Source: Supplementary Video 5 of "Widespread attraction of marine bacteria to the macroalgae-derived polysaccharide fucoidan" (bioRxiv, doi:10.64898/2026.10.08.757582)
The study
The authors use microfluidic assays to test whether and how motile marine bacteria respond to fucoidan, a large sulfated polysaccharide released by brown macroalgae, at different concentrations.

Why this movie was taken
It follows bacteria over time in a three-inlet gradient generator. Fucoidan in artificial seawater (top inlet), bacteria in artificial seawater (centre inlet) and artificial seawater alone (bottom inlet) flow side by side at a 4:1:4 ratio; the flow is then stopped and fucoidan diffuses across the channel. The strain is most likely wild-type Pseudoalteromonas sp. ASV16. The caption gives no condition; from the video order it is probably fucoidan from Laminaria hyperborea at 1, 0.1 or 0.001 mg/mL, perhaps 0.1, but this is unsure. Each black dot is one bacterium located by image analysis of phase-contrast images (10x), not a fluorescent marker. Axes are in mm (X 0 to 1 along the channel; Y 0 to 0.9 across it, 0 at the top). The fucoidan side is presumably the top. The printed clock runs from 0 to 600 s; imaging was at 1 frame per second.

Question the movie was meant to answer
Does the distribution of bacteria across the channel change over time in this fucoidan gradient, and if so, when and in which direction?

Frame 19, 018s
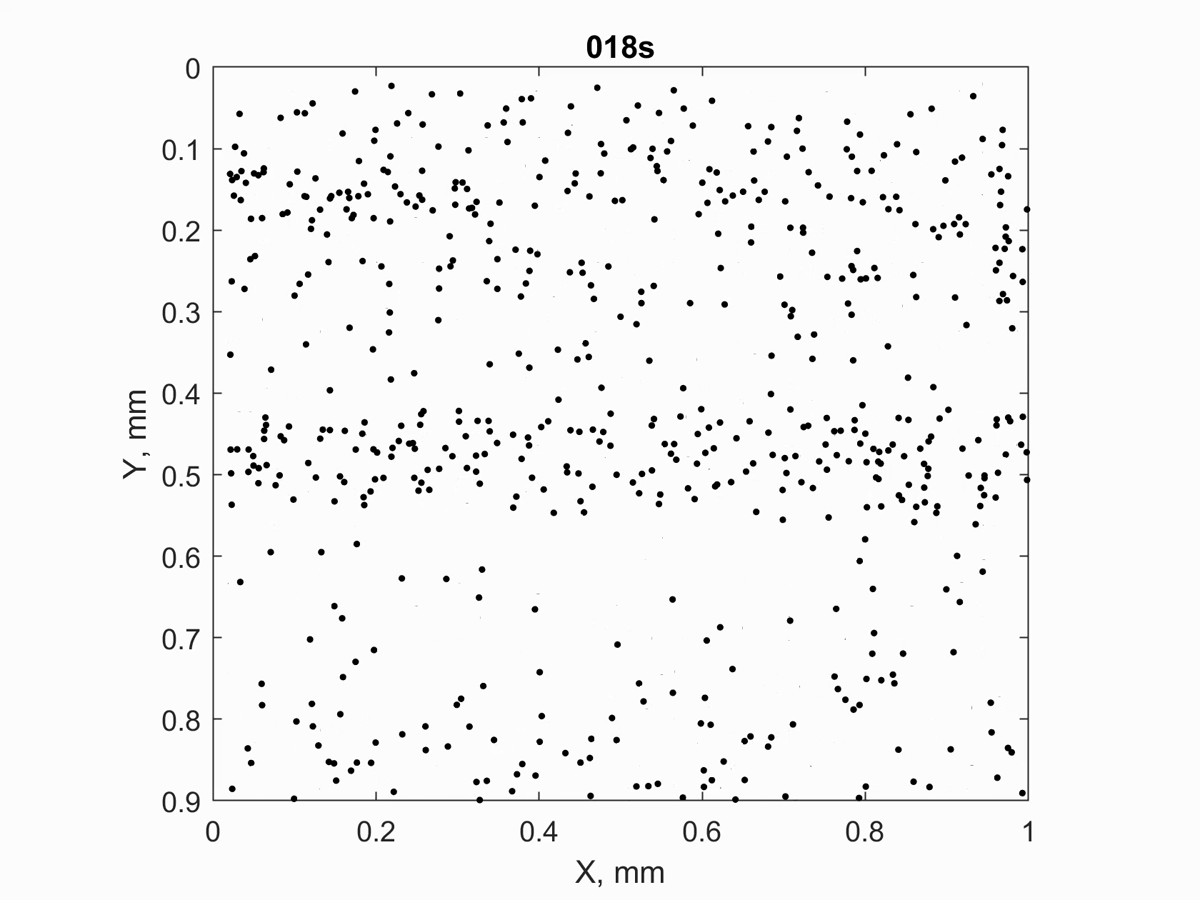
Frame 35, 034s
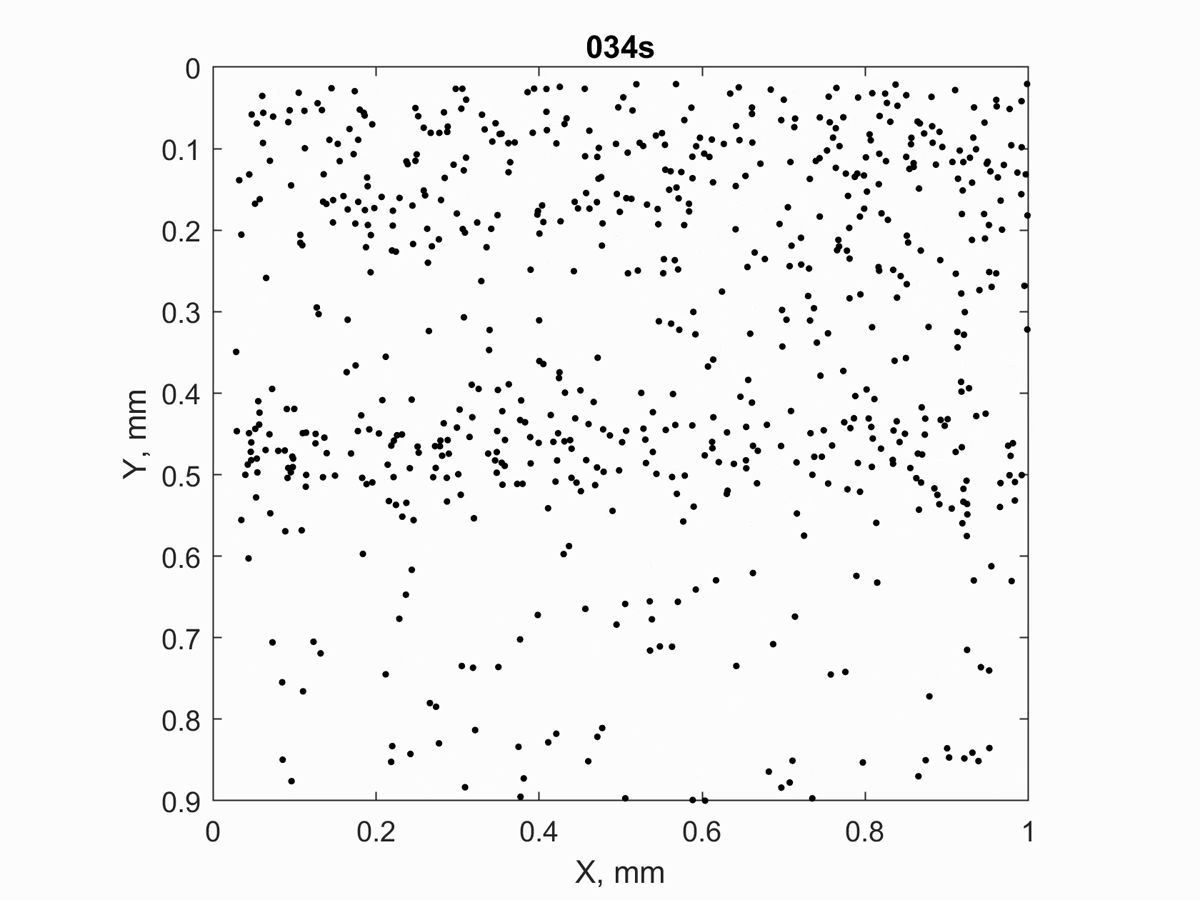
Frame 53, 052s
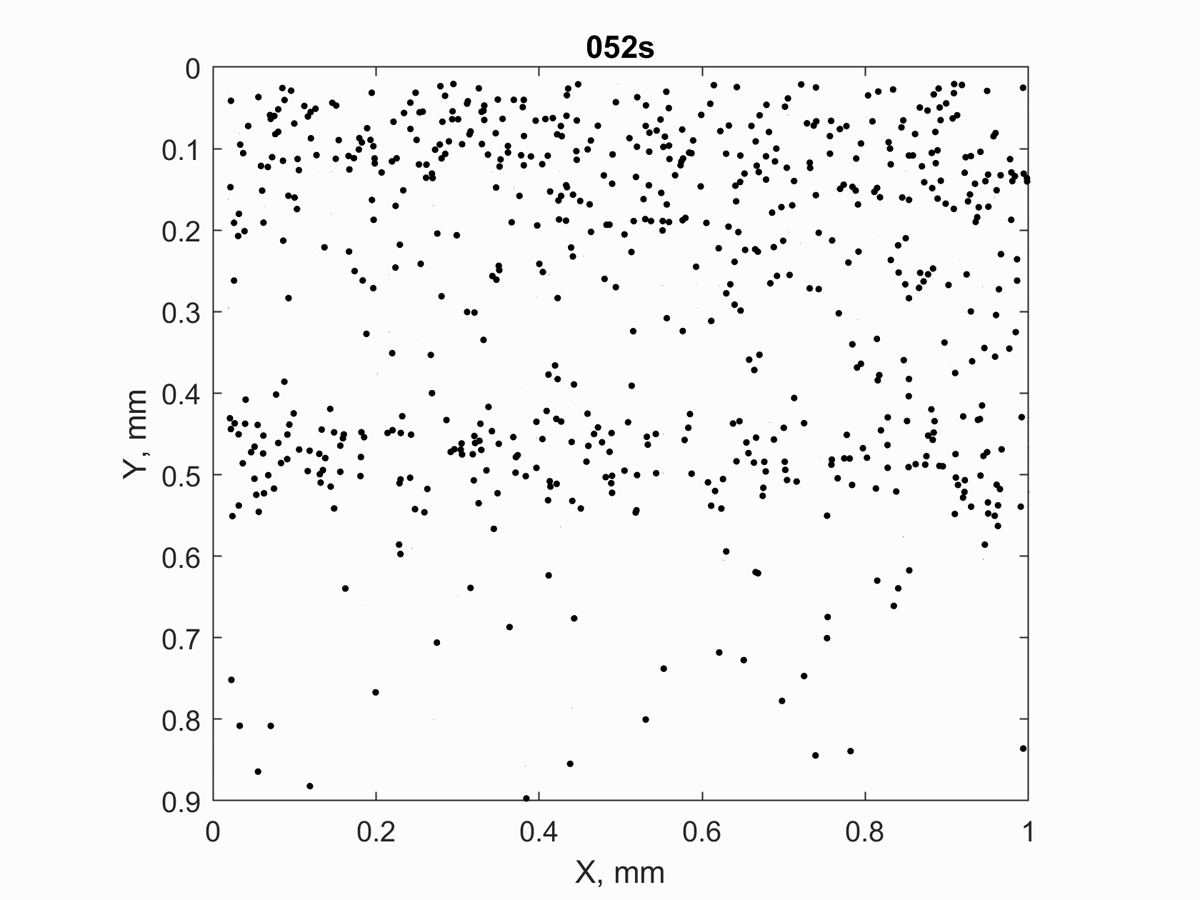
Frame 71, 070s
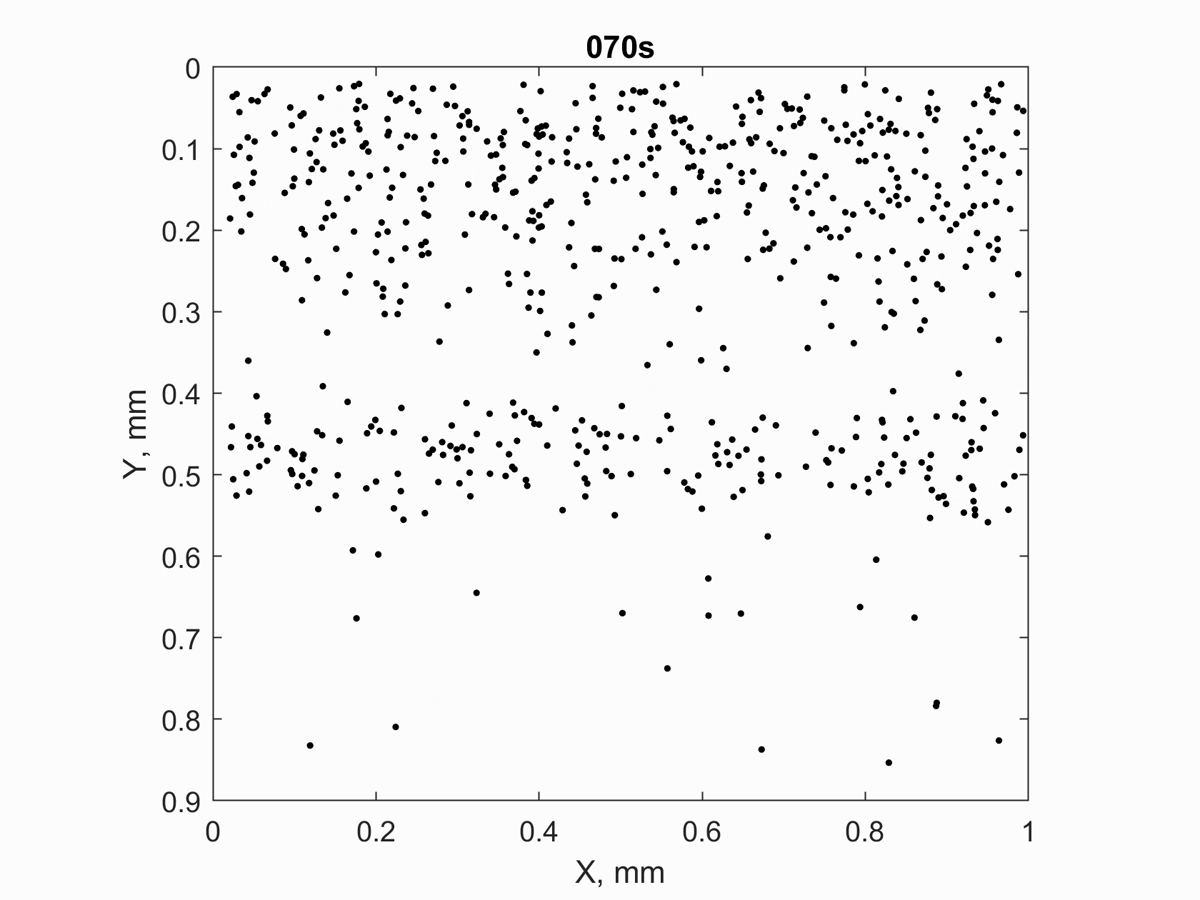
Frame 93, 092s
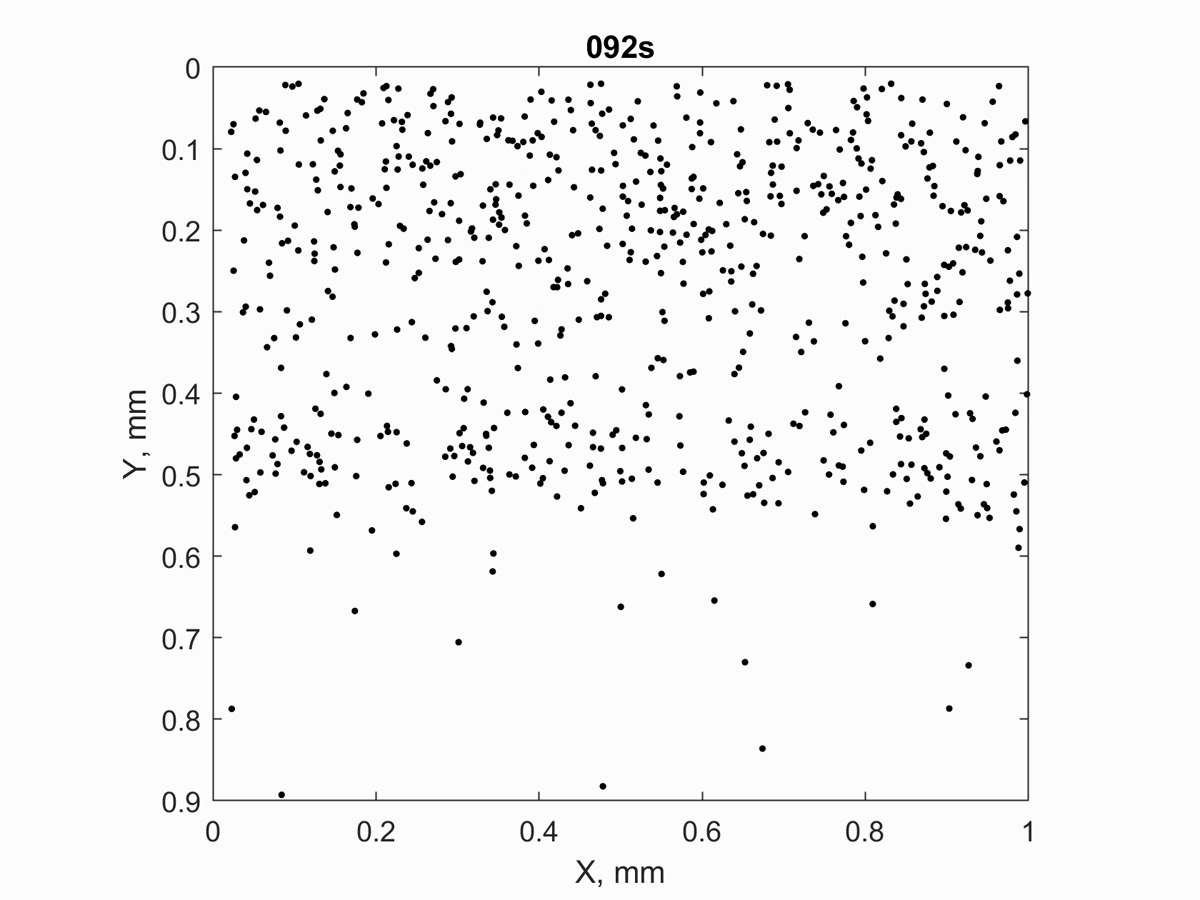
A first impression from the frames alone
The population separates twice: a near-total early exclusion, relaxation, a weaker second separation, then decay. Seen: the flanks start balanced. The seawater flank then empties (more than twentyfold difference at 80-106 s), refills by about 175-215 s, thins again to about a threefold difference at 296-366 s, and recovers to about 1.3-fold at 600 s. Unbiased mixing can only level a population that has lost its directional memory, so the renewed separation needs either bias or retained momentum. Inference: one possibility is two cues with different diffusion speeds, a small companion molecule first and the polymer later. Another is a damped slosh, with swimmers released together bouncing between walls. The sequence top edge (34-70 s), centre (106-120 s), far edge (136-175 s) and back (215-300 s) resembles a round trip. The later plateau of more than a minute fits a simple slosh less well.

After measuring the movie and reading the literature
Bacteria gather near fucoidan, disperse, then gather again
In one gradient condition of the seaweed sugar fucoidan, swimming marine bacteria crowd to one side within about a minute, spread back almost evenly by about three minutes, and then shift back to the same side for several minutes, which simple random swimming in our simulations does not reproduce; the cause is unknown.

Swimming bacteria released beside a fucoidan stream should collect on the attractive side and then spread as the gradient fades. In this movie they do so twice. No fucoidan-free run in this device was available, and the plotted replicates are technical, so the cause cannot be settled here.

I located every dot and scored the imbalance between top and bottom edges. The index rises to 0.90 at 80-108 s, falls to 0.18 at 176-206 s, climbs to 0.51 at 296-368 s and ends near 0.12, in 3 of 3 thirds of the field. The first reader's sequence holds, but the edges do not start balanced, and part of the earliest thinning below is probably cells leaving the view: in 20 s the lower part loses about 153 cells while the upper gains none.

The second separation is a transfer. Between about 200 and 315 s the upper part gains about 91 cells and the lower loses about 79, although the upper was already denser. Static cells do not shift across the channel.

Could the population bounce between walls? That needs about 8 um/s kept for minutes; the paper measures 35-50 um/s. Of 720 simulations of unbiased swimmers, 52 rebound at roughly the right time. The 40 I could inspect first swing to the wrong side, which the real cells do not; 12 were not inspected. A renewed bias toward the fucoidan side is the better reading, at about 0.7, but it is inferred, not seen in single cells.

What renews it is untested. Models with one cue gave no rebound. A two-cue model fitted best overall but rebounded by 0.04 at most. An imposed lapse in sensitivity rebounded in one of two runs, and no model fitted well. Recovery from adaptation is only a candidate, at about 0.25.

None of the four other movies quantified shows it: Videos 1, 2 and 4 have no second peak and Video 6 is too short; all are other conditions. The paper's Fig S7D, which probably includes this movie, shows it in 3 of 3 technical replicates, with the second peak near 5-6.5 min. At low dose, 1 of 3 replicates makes a clear second excursion of opposite sign, which leaves room for a device effect.

So the curve is already in print. The text I read does not describe the second peak and calls the response consistently short-lived and limited to steep gradients. What remains is that mismatch, worth a blank run, fresh devices and size-fractionated fucoidan, rather than a new phenomenon.

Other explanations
1. Damped slosh of swimmers released together. For: order of events; lower bins half-refill in order from 136 s (Y 0.54-0.60) to 156 s (Y 0.84-0.90); 52 of 720 simulations rebound. Against: a round trip of about 240 s needs about 8 um/s kept for minutes against 35-50 um/s measured in another fucoidan (Fig S6); the 40 printed rebounds overshoot to negative beta; the second plateau lasts over a minute. Simulations had uniform speed. 0.1.

2. Device or stop-flow effect (not simple cross-channel flow, which the static band argues against). For: no blank run; Fig S7F has a second excursion of opposite sign at similar time in 1 of 3 replicates. Against: absent in Videos 1, 2, 4 and in 3 of 3 replicates of Fig S7B. 0.15.

3. Detection artefact. Against: visible total steady after 150 s, same in 3 of 3 X-thirds, reproduced by the authors' own analysis (Fig S7D). 0.03.

4. Cells from the hidden strip (Y 0.9-1.0) cause the refill. Against: refill starts nearest the centre; from 110 to 180 s the upper part loses about 147 and the lower gains about 147. Likely only for the early phase. 0.02.

Forms of renewed bias, overlapping the 0.7: (a) two cues with different diffusion speeds. It had the lowest cost in both fit runs (6.34 and 2.49), which is in its favour, but its rebound was at most 0.04; in ISCA with F. vesiculosus fucoidan most activity was above 5 kDa. The fits were time-limited, so not excluded. 0.2. (b) one cue, attractive when concentrated and repellent when dilute: no rebound in 2 of 2 fits, but instantaneous response assumed. 0.1. (c) adaptation and recovery: 0.25. (d) other or unknown: the rest.

Chemokinesis alone (35 to 50 um/s in fucoidan) was not simulated; it is expected to favour the slower, seawater side, the wrong direction (established theory, PMC7960630).

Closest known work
Nearest: the source preprint itself, opened and read in part. Fig S7D is the same curve in 3 technical replicates. What is left: a description of the second peak, the count showing transfer up the density gradient, and the mismatch with the text.

Other papers, opened at keyword passages only: PMC7960630 (model of chemotaxis plus chemokinesis in a transient pulse). Same: swimmers in a diffusing pulse. Differs: no second separation in those passages. PMC11149930 (E. coli and potassium): over-adaptation and a biphasic Tar response in time; single-cell signalling, another cue. PMC10700628 (marine bacteria, laminarin and alginate): same kind of attraction; my keyword search returned one irrelevant methods passage, so it does not test for a two-peak time course.

Abstract only: PMC12423644 (drift velocity in changing gradients), PMC5578741 (adaptation inverting thermotaxis).

Seven searches returned no title or abstract on a second accumulation in a stopped-flow gradient; that is a limited search of open papers.

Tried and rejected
- Cross-channel flow and axial patches: not supported.
- Swimming speed and direction from pair displacements: too dense; direction counts also lean upward when net flux is downward.
- Unbiased simulations: 668 of 720 fail, 52 pass loosely; 40 of 40 printed passes have the wrong trough, 12 not inspected. The earlier wide scan timed out.
- Continuum fits: unbiased, one-cue and biphasic gave no rebound in 2 of 2 runs; two-cue at most 0.04 but lowest cost; gain gap 1 of 2. Some parameters hit bounds. Weak evidence.
- Video 6 as the low-concentration match: beta +0.5 against -0.8 in Fig S7F, axis flips near the end; not used.
- Videos 1 and 2: bursts of excess detections near 50-80 s, outside the interval compared.

